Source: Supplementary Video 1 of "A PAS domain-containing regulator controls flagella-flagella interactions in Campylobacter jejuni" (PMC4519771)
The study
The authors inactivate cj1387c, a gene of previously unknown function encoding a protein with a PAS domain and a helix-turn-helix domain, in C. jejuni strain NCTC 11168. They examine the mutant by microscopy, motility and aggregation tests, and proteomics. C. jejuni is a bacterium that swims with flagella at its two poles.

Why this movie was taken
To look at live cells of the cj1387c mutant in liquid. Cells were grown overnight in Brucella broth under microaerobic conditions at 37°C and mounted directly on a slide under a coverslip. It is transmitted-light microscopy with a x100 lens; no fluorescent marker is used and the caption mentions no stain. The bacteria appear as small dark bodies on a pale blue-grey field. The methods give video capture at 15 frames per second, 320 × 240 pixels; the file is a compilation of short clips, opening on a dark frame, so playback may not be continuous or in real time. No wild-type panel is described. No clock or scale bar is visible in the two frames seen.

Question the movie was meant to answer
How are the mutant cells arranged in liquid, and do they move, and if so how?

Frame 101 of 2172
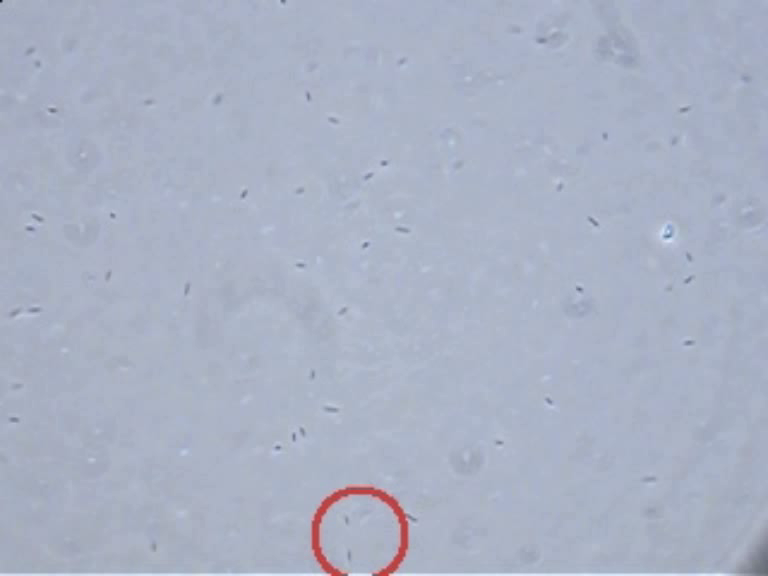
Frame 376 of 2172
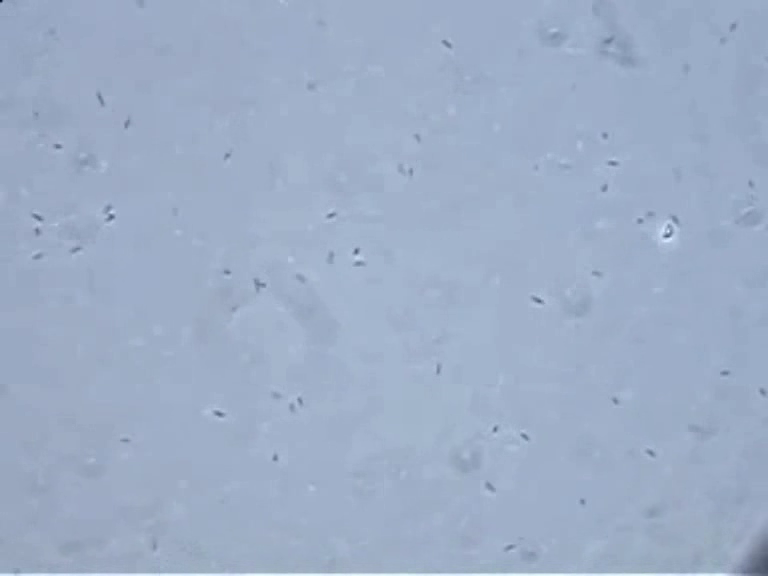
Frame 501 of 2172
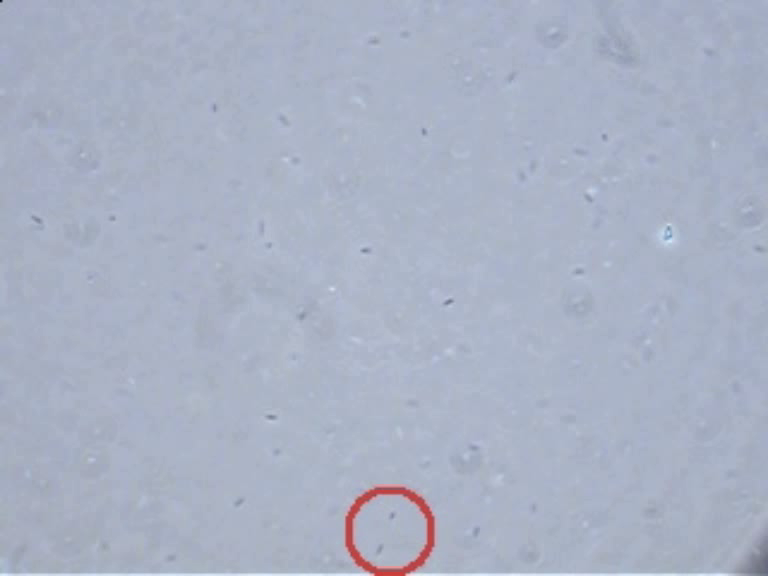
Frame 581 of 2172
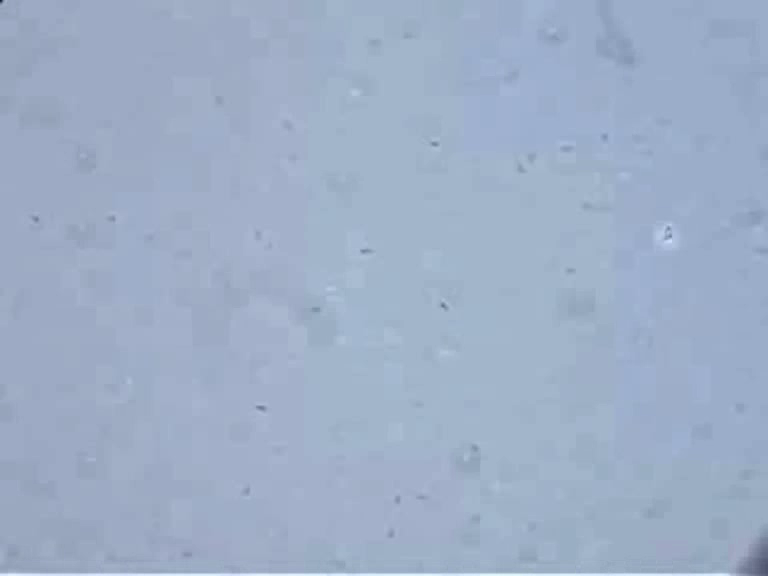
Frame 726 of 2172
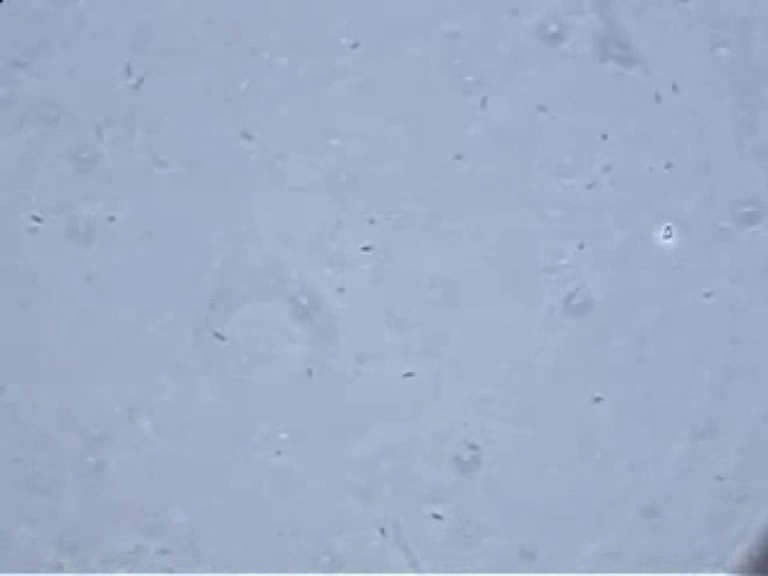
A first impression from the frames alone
Two mutant rods swim as one unit across an apparently empty gap of about two cell lengths. Seen: in each case two rods travel end to end with centres about three cell lengths apart. The spacing hardly changes, even round an arc of about 30 cell lengths, and the line through the rods swings with the path while neighbours go elsewhere. Established: C. jejuni has flagella at both poles, and a brightfield microscope at this resolution would not show a flagellum. Inference: the gap is too wide for a simple septum between sisters. Pole-to-pole flagellar entanglement is the most economical link, and the constant spacing suggests that the link is taut (front cell pulling) or stiff. A pale or lysed middle cell remains possible. The second and third sightings may be the same pair or the same field, so these may not be three independent cases.

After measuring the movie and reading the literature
Flagella-linked mutant cell pairs swim as one
Two mutant Campylobacter cells swim in single file at a fixed distance with nothing visible between them; the source paper already describes these as motile "cell trains" joined by their flagella, and the film was made to show them.

Campylobacter jejuni carries a flagellum at each pole. In this film of a cj1387c mutant, the first reader saw two rods swim in single file across an empty gap and proposed entangled flagella. The sighting holds, the explanation is well supported, and both are the source paper's own result. The link itself was not tested in these live cells: no flagellum is visible, and no wild type or flagella-less control was filmed.

The compilation alternates circled stills with live clips. In the three sightings, centre spacing is 36.1 ± 1.5, 35.9 ± 0.7 and 35.2 ± 0.9 px, a little over three cell lengths. It stays within 33.5-37.5 px in 34 of 35 frames. The gap shows no cell-like signal in 24 of 24 frames of the first two tracks.

Those positions were set by eye, so I repeated the test with an automatic search of all eight live clips. It found seven long chains at 36 px and none at 28, 32 or 40-60 px; shuffled frame order gave none in 15 runs. Chains at 36 px occur in three of eight clips. In the first clip they follow on from one another, so the first and third sightings are very likely one pair. Altogether there are only one to three different pairs. A few chains at about 20-24 px also exist, and these might include dividing cells. The search missed one short-gap pair visible by eye, so it undercounts.

Some measurements went against a tidier story. The smaller cell leads in 55 of 60 frames in clip 1, but in only 7 of 23 in clip 3, so I withdraw any rule about which cell leads. A neighbour control was too small to help.

The paper supplies the missing evidence. Stained mutant pairs are bridged by flagella at about three cell lengths, by my estimate. Trains are absent without flagellin, present with paralysed flagella, and survive vortexing and a needle. A stained wild-type cell joined to a small dark body and a faint thickening in one mutant link leave small doubts.

The text says trains of two or three cells are motile, cites this video, and notes a leading cell. A later paper says the chains do not reverse. Only the spacing measurement is unprinted in what I read. The finding is real but published, so I score it low.

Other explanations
1. Pale, lysed or ghost middle cell: no dark signal beyond background in 24 of 24 frames of A and B, but one stained Fig 2B pair has a faint thickening midway along its link, so a very thin remnant is not excluded. About 4%. Gap not measured in clip 3.
2. Late-division sisters joined by a septum: the gap of 2+ lengths is too wide for the 36 px pairs. It remains possible for the shorter (about 16-24 px) chains. Under 2%.
3. Chance neighbours or hydrodynamic following: 7 chains at 36 px, none at 28, 32 or 40-60 px, none in 15 shuffled runs. Shuffling also removes ordinary continuity, so the other-spacing comparison is the better control. Under 1%.
4. Repeated frames or a doubled compression image: live frames differ, the two cells differ in size and shape. Under 1%.

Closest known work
PMC4519771 (opened; source paper): same strain, movie, finding and explanation; differs only in giving no spacing measurement in what I read.
PMC7332011 (opened, passages): says such mutants swim together as linear chains of up to four cells that do not reverse, and relates this to inhibited flagellar unwrapping; no pair tracking in the passages read.
PMC11187230 (opened, passages): an sRNA represses cj1387c; cites its flagella-flagella role; no paired swimming in the passages read.
PMC6742949 (opened, passages): cj1388 mutant motility and autoagglutination; no trains in the passages read.
Left as new: only the spacing measurement.

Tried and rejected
My earlier claim that the smaller cell leads each time is withdrawn: it fails in clip 3 (7 of 23 frames) and in the 20 px pair (0 of 29).
Nearest-neighbour linking jumped between fast cells. Neighbour-pair control too small, and clip B's four pairs did not argue for the claim; replaced by the automatic search. That search found nothing in clips 4, 5, 7 and 8, and missed the short-gap circled pair seen by eye in 1473-1517, so it undercounts chains. First crop montage failed on a missing frame, redone in a check. Frame 433 unusable. Literature searches: checks.

